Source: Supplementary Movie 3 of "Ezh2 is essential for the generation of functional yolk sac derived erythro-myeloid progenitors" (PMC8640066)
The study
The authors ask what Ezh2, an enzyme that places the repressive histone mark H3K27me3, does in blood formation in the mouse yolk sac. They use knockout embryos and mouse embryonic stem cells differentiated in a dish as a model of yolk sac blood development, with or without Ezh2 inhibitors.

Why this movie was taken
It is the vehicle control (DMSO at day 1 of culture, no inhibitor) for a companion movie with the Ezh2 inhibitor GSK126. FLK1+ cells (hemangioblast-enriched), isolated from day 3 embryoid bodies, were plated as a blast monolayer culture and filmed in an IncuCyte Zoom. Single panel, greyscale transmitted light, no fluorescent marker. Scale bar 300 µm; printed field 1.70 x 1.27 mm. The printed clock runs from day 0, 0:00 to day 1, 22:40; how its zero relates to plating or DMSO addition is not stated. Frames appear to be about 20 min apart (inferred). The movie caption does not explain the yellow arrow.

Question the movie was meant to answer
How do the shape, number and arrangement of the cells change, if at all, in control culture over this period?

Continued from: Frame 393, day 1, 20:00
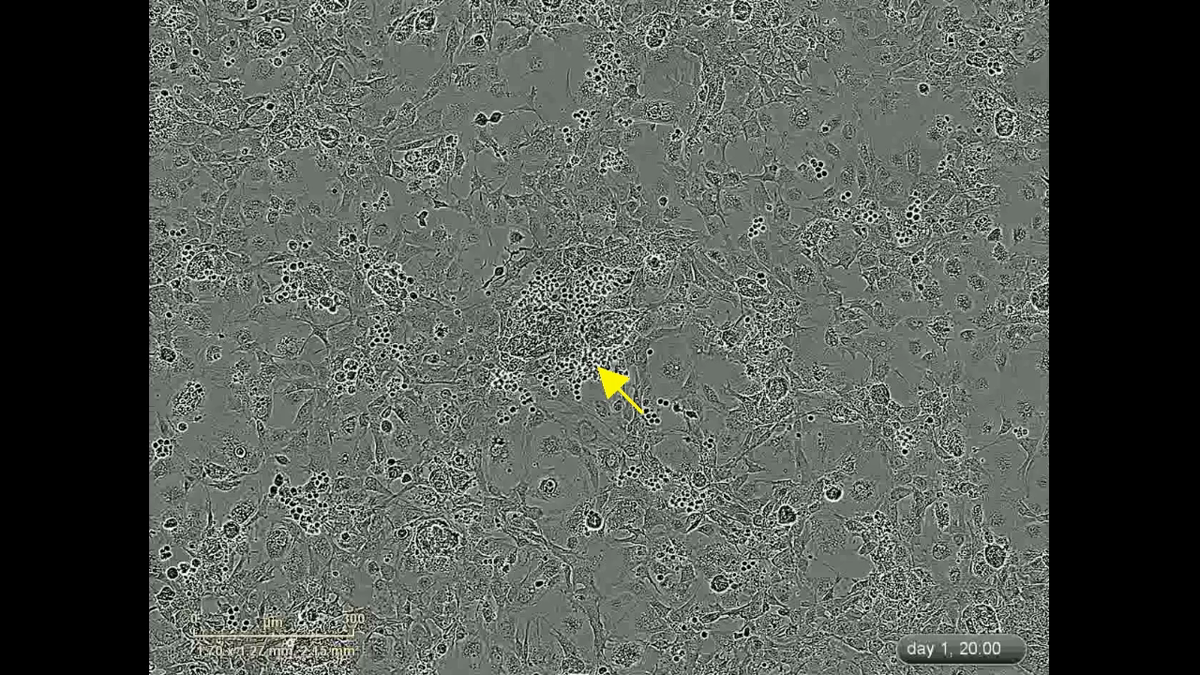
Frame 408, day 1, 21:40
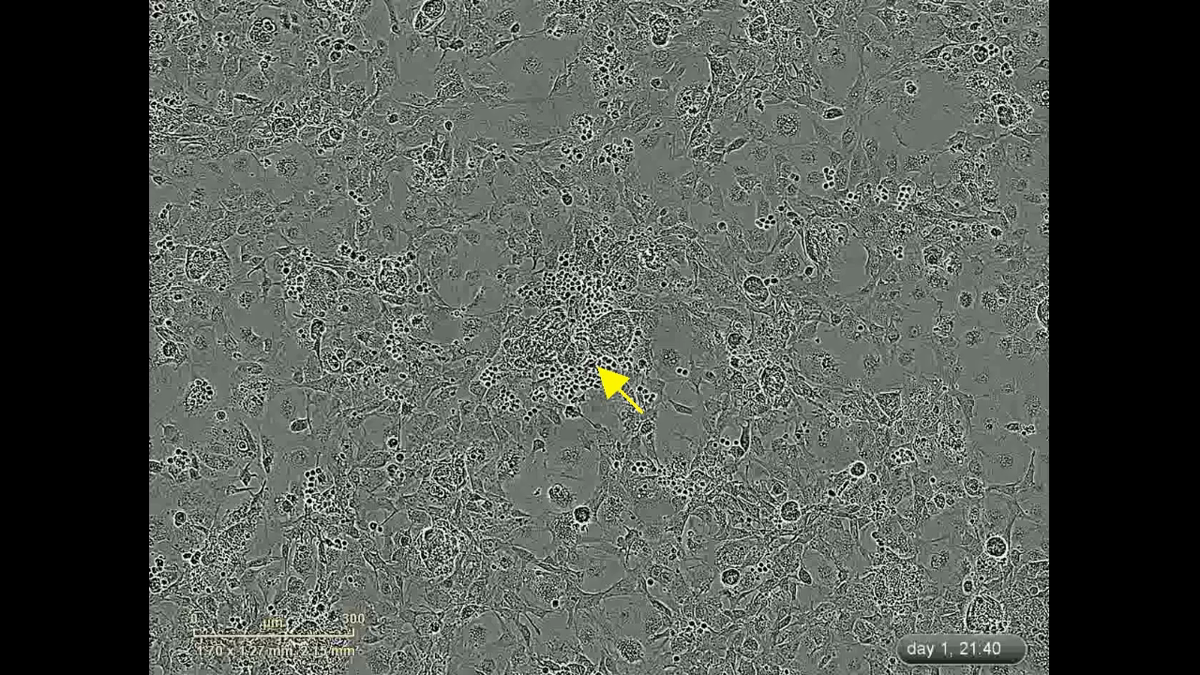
The arrowed colony's blood-like cells again travel from the cap to the lower side of the core and neighbouring island, undoing the previous interval's upward shift. The cap is still broad and packed at 20:40. From 21:00 round cells gather beneath the core while the cap loosens, and by 21:40 a narrower cap, a line of cells in the channel and a packed lower group form one connected gathering. Gain below accompanies loss above, so redistribution explains most of the change, and new emergence is not evident.

The core stays broad and textured. The island, partly overlain at 20:00, shows a firm oval outline by 21:40, probably because progenitors moved off it and its cells tightened. Both remain attached, so adherent and blood-like states still coexist.

Away from the colony, round-cell groups to its left and farther below loosen or shrink, and the chain below and to the right no longer reaches toward the colony. These cells may have scattered, spread or died, so accumulation there is not steady.

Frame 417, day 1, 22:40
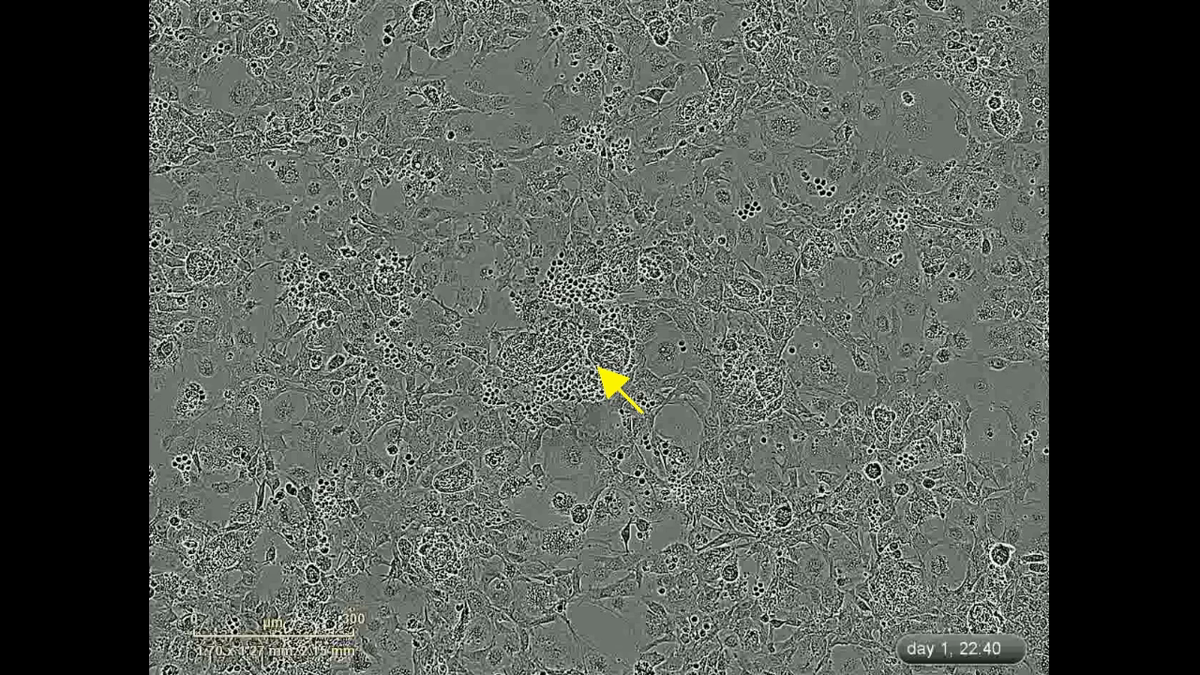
The arrowed colony's blood-like cells separate into two groups as its adherent core tightens, again without a clear rise in number. Round cells still link the cap to the lower group through the channel at 22:00. By 22:40 few remain there: the cap has withdrawn above the core, and the rest form a packed band beneath it. The core meanwhile condenses into a smoother, sharply edged oval beside the still-rounded island. Actomyosin tension probably drives this, while the progenitors regroup through weak contacts.

Below, another adherent cluster becomes a firm ellipse, so contractility is not confined to the colony. The left-hand round-cell groups regather by 22:20, so the loosening I noted at 21:40 was at least partly transient.

By the movie's end, sparse FLK1+ cells have become a much fuller adherent layer with local round-cell colonies. This fits endothelial-to-hematopoietic transition in control culture, but blood identity, and the share due to division, remain unproven without markers or tracking.

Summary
FLK1+ mesoderm cells can give rise to endothelium and blood. In other blast cultures they form adherent colonies with a core that includes hemogenic endothelium, which gives rise to blood cells [PMC7648599]. Here, sparse spread and rounded cells (day 0, 0:00) migrated and made mostly brief contacts. The arrowed island drew together by 6:00, recruited neighbours and lengthened by 12:00, then split around 15:00. Its left part kept a compact, textured core, around which round, refractile cells accumulated by the dozen from 16:00, while its right part stayed an attached island. This fits endothelial-to-hematopoietic transition, but no marker confirms it.

On day 1 the round cells spread around and over the core and neighbouring island. Short intervals showed mainly regrouping, but the round cells that can be seen separately roughly doubled between 0:40 and 14:00-16:00, then levelled off. Adherent bodies repeatedly tightened and relaxed, probably through actomyosin tension. By 22:40 the round cells lay above and below the core, within a much fuller adherent layer.

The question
The movie answers it partly. Shape and arrangement clearly change: scattered cells (day 0, 0:00) become a crowded adherent layer with compact bodies and clustered round cells (day 1, 22:40), and both forms coexist in the arrowed colony at 0:40, 8:40 and 16:20. Number probably rises too: cells cover about a third of the substrate at the start and over nine-tenths at the end, although spreading contributes, and the colony's round cells increase until about 14:00-16:00 on day 1, with no clear further gain by 22:40. Smaller round-cell groups also become more common elsewhere. Stacking, crowding and changes in image contrast prevent reliable counts, and division, recruitment and new rounding cannot be separated. Blood identity is unproven. One control field cannot show what Ezh2 does: the single GSK126 field also ends with an arrowed round-cell colony in a full layer, so any difference needs counts and replicates.

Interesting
First, the round cells shuttle between cap and lower band (day 1, 17:20-22:40) yet stay at the colony. The adherent bodies may act as a niche through adhesion or attractants. The retention is clear; its cause is a guess, and medium flow could contribute. Track labelled cells with and without integrin or chemokine-receptor blockade, using inert beads to report flow.

Second, the core persists from about day 0, 14:40, tightening (day 1, 12:40, 15:40, 22:40) and relaxing (14:40, 16:20) beside the round cells. Contraction might help release them or just reposition them. The shape changes are clear, but any link to release is weak. Image myosin and RUNX1 or CD41 reporters, then inhibit ROCK or myosin.

Third, very large, flat cells occupy clear patches, one nearly 200 µm across below and left of the core by about day 1, 4:00-9:00, and others right of the island and below the colony by 20:00-22:40. They could be smooth muscle, endothelial or simply well-spread stressed cells. Their presence is fairly certain; their identity is not. Stain for αSMA, VE-cadherin and senescence markers, and trace them clonally.

